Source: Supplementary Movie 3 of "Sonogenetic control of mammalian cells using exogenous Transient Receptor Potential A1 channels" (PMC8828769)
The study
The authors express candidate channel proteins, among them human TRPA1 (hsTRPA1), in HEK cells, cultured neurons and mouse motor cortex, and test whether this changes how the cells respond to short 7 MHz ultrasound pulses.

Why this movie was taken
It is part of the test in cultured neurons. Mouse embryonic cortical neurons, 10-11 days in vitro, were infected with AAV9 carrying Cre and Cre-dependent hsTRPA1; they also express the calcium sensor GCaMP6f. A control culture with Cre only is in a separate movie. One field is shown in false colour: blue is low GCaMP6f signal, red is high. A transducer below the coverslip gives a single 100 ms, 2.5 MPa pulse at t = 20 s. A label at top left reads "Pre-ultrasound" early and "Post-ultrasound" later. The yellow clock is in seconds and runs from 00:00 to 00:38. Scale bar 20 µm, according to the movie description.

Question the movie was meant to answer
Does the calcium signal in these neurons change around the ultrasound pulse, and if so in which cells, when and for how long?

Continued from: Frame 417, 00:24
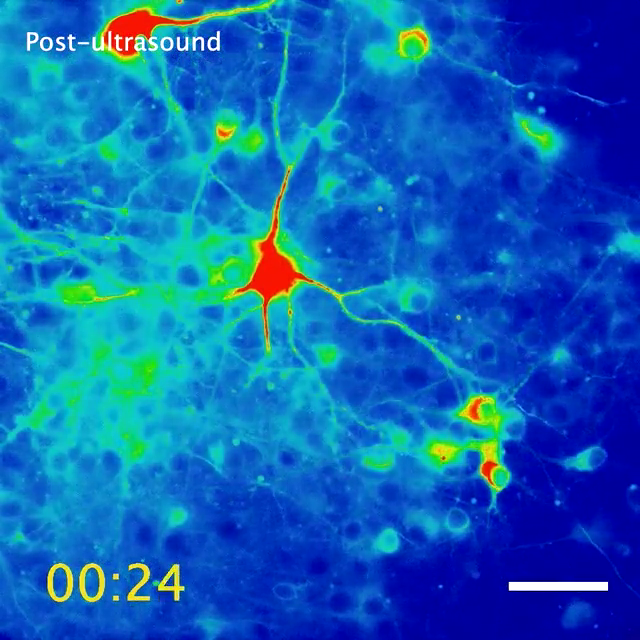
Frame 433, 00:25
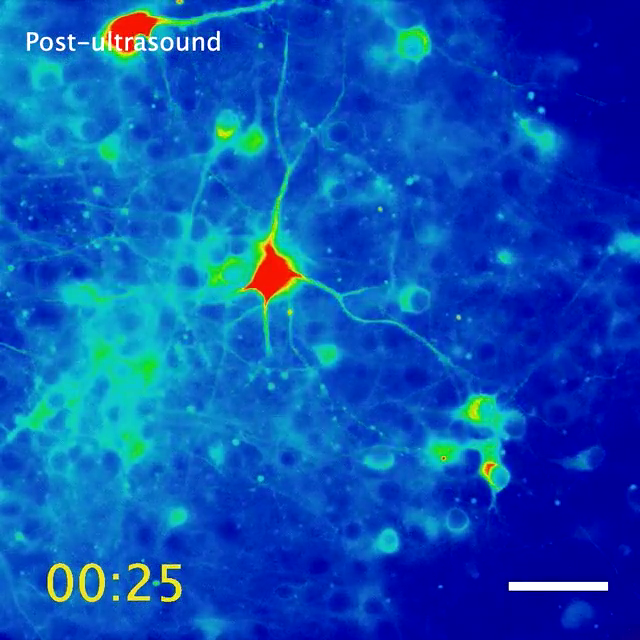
The two large neurons that lagged are now clearing their calcium, starting in their dendrites, once the brief renewed firing has ended. In the multipolar cell, the saturated stretches of the ascending and descending dendrites fall smoothly to a moderate level, leaving only the soma and the dendrite bases at the top of the scale. The upper-margin neuron's long process drops the same way. This makes continued strong firing or TRPA1 entry along these dendrites less likely. The somata have less membrane per volume and probably more sensor to unload, but saturation still hides whether they are falling.

Elsewhere, the elongated cell in the dense group fades almost into the surrounding neuropil as its process disappears. The responding upper-pair cell approaches the level of its steady partner, and the sparse-edge cluster keeps only a trace of saturation. The partner and the ring-shaped cell beside the multipolar neuron hardly change, so a general focus shift or bleaching cannot explain the selective decline. About 5 s after the surge, removal dominates. The exception is the small soma toward the sparse side that had fired separately after the first burst: it gives one brief, small transient at about 25.6 s, so single cells can fire again before the network has fully recovered.

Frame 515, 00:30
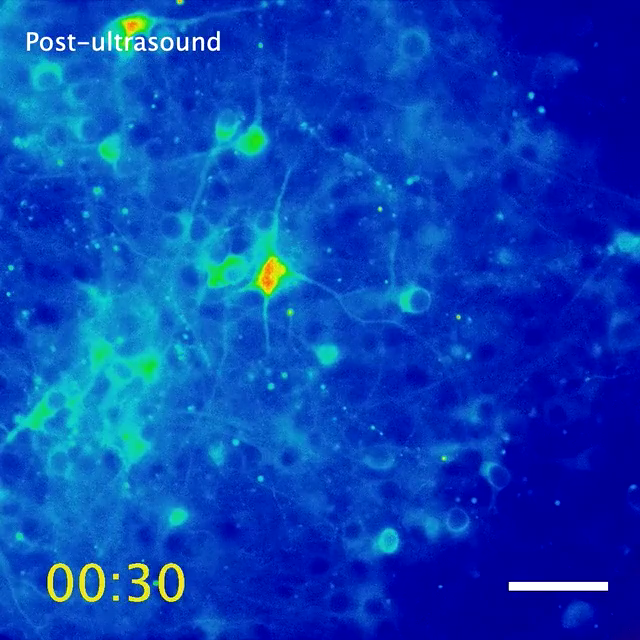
The two large neurons now clear calcium from their cell bodies, the last part of the response to recover. The saturated core of the multipolar soma shrinks steadily from 25 s and drops below the top of the scale at about 29 to 30 s. The upper-margin neuron follows almost the same course. With saturation gone, both somata are seen to be still falling rather than holding a plateau, which makes sustained TRPA1 entry or continued strong firing there less likely. Their slowness probably reflects a larger calcium load, more buffering sensor and less membrane per volume.

The sparse-edge cluster recovers sooner: its last saturation disappears by about 27 s, and by 30 s its somata have sunk almost into the neuropil, leaving one as a faint ring around its nucleus. Their brightness therefore came mostly from activity. The upper-pair partner and the ring-shaped cell beside the multipolar neuron stay steady, arguing against bleaching or defocus. No new burst appears, so the network is probably near rest about 10 s after the surge.

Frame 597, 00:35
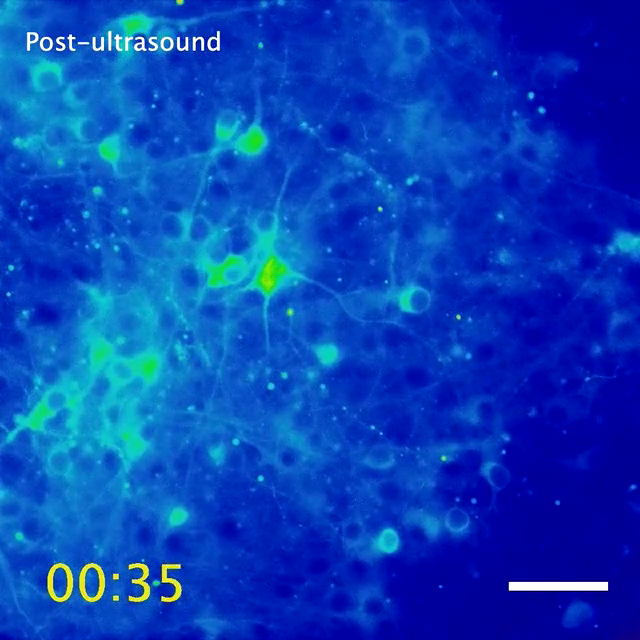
The last two loaded neurons are returning to rest, and no new burst interrupts them. The multipolar soma and the upper-margin neuron lose calcium quickly from 30 to about 32 s, then more slowly, as expected when pumps and exchangers work against a shrinking excess and the signal nears its resting level. By 35 s the upper-margin soma is near the level of its own process, while the multipolar soma is only slightly brighter than the steady cells beside it. Its dendrites barely change, so they had already recovered while the soma was still unloading.

The sparse-edge cluster, the upper pair and the dense group stay level, so this is selective clearance, not bleaching. A persistent TRPA1 leak large enough to hold calcium high is now unlikely in these two cells, though a small one balanced by pumps would be invisible. The quiet since the last small transient at about 25.6 s is about as long as the gap between the two spontaneous bursts, so it does not show that ultrasound suppressed firing.

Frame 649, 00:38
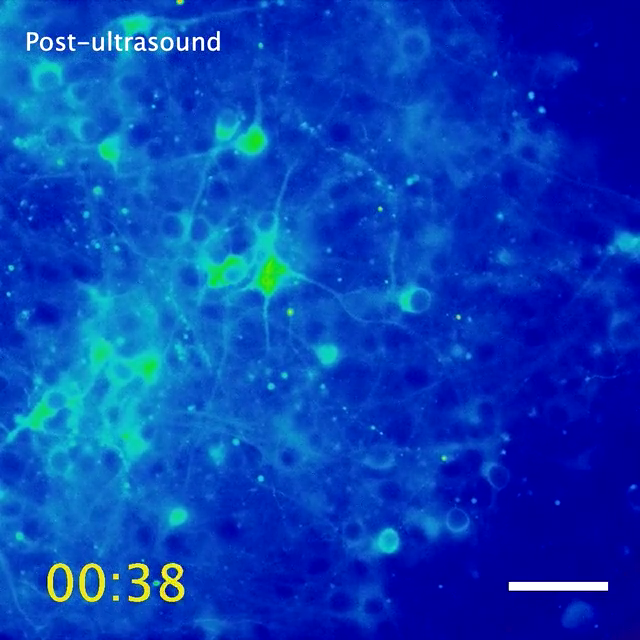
The network ends the movie close to rest. From 35 to 38 s there is no burst; only a cell at the margin beside the dense group brightens very faintly near 36 s, with a trace in the neuropil next to it, probably a little local firing. Elsewhere the last tail of clearance continues. The multipolar soma loses a little more signal and ends only slightly above its level at 18 s, and the upper-margin soma dims slightly. Pumps and exchangers are probably removing the last of the excess there. The upper pair and sparse-edge cells hold their levels, so no lasting TRPA1 calcium load is visible.

The surge after the label change was reversible: neurites recovered within a few seconds, most somata by about 30 s and the two largest cells by about 35 to 38 s. It was larger and broader than the spontaneous bursts, and it began while the second of them was already fading. The following quiet is about as long as the single earlier gap, too little to claim suppression. Attributing the surge to TRPA1 needs repeated pulses and the Cre-only control.

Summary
These cultured cortical neurons keep cytosolic calcium low with pumps and exchangers, and firing raises it through voltage-gated channels and synaptic receptors. GCaMP6f reports that balance; the cells carrying TRPA1 are not marked. The network fired a small, partial burst unprompted at about 4.5-5 s, with a few cells active until 8 s, then stayed quiet until a second burst began at about 18.7 s. That burst peaked near 19.3 s and was fading when the label changed, about 0.1 s before the clock reached 20. Calcium then surged, reaching about ten times the field-wide rise of either burst. A cluster near the sparse edge and an out-of-focus soma away from it led, distant neurons and neurites followed within about 0.1 s, and the multipolar neuron then saturated. The speed and spread suggest spikes and synaptic recruitment, possibly triggered by TRPA1 current. The neurite mesh peaked near 21 s and cleared within seconds, interrupted by a weak, partial reactivation of the multipolar neuron and dense group at about 24 s. Most somata recovered by 30 s, and the multipolar and upper-margin neurons by about 35-38 s, with no visible lasting calcium load.

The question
Yes for the change, only partly for its cause. Calcium clearly rises just after the pulse: compare 18 s before the second burst with 20 and 23 s. The strongest responders are the sparse-edge cluster, upper-margin neuron, multipolar neuron and one upper-pair cell; its partner and several ring-shaped cells gain little beyond the haze around them. Cells rise from about 0.2 s after the label change. Elevation lasts a few seconds in neurites and some 15 to 17 s in the largest somata. The companion movies support an ultrasound effect that depends on TRPA1. In the Cre-only culture only one neuron rises strongly after its pulse, although that culture also bursts spontaneously, and in another TRPA1 culture each of five pulses is followed by a network-wide rise. Causation in this trial stays less certain, because a spontaneous burst began about a second before the pulse. The first even brightening at 20 s may be partly optical, since the Cre-only background also steps up then. One example per condition cannot give a rate of response.

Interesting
The sparse-edge cluster is among the leaders of the surge, and some of its neurons also join earlier bursts. They may be excitable initiators rather than the cells most sensitive to ultrasound; in other cortical cultures electrically evoked bursts recruit the same leader sites as spontaneous ones (PMC5567348). Yet another early responder sat out both bursts, and elsewhere cultured neurons answer ultrasound with synapses blocked (PMC8789820). Confidence is low to moderate; tag TRPA1, repeat pulses, block synapses and compare the order of activation.

Resting brightness predicts response poorly. Cluster cells nearly invisible at rest saturate, while the bright upper-pair partner barely changes. Bright cells may express more sensor, hold higher resting calcium or be less healthy. The mismatch is clear, its cause uncertain; measure sensor level, viability and cell type, and evoke spikes electrically.

Neurites recover before somata, and the curved dendrite brightens before its soma. Surface-to-volume ratio could explain both, and depolarised hippocampal neurons also load their dendrites first (PMC9795003), though the early dendritic rise might reflect local synaptic or TRPA1 entry. Confidence is fairly high for the clearance order, low for an entry site, because out-of-focus haze contributes. Fast volumetric imaging with synaptic, sodium-channel or TRPA1 blockers would test this.

The reactivation at 24 s shows that part of the network can fire again about 4 s after the pulse, before it has cleared its calcium. It may be a reverberation of the surge or ordinary spontaneous firing. The rise is clear, its origin unknown; repeated trials with and without a pulse would tell.

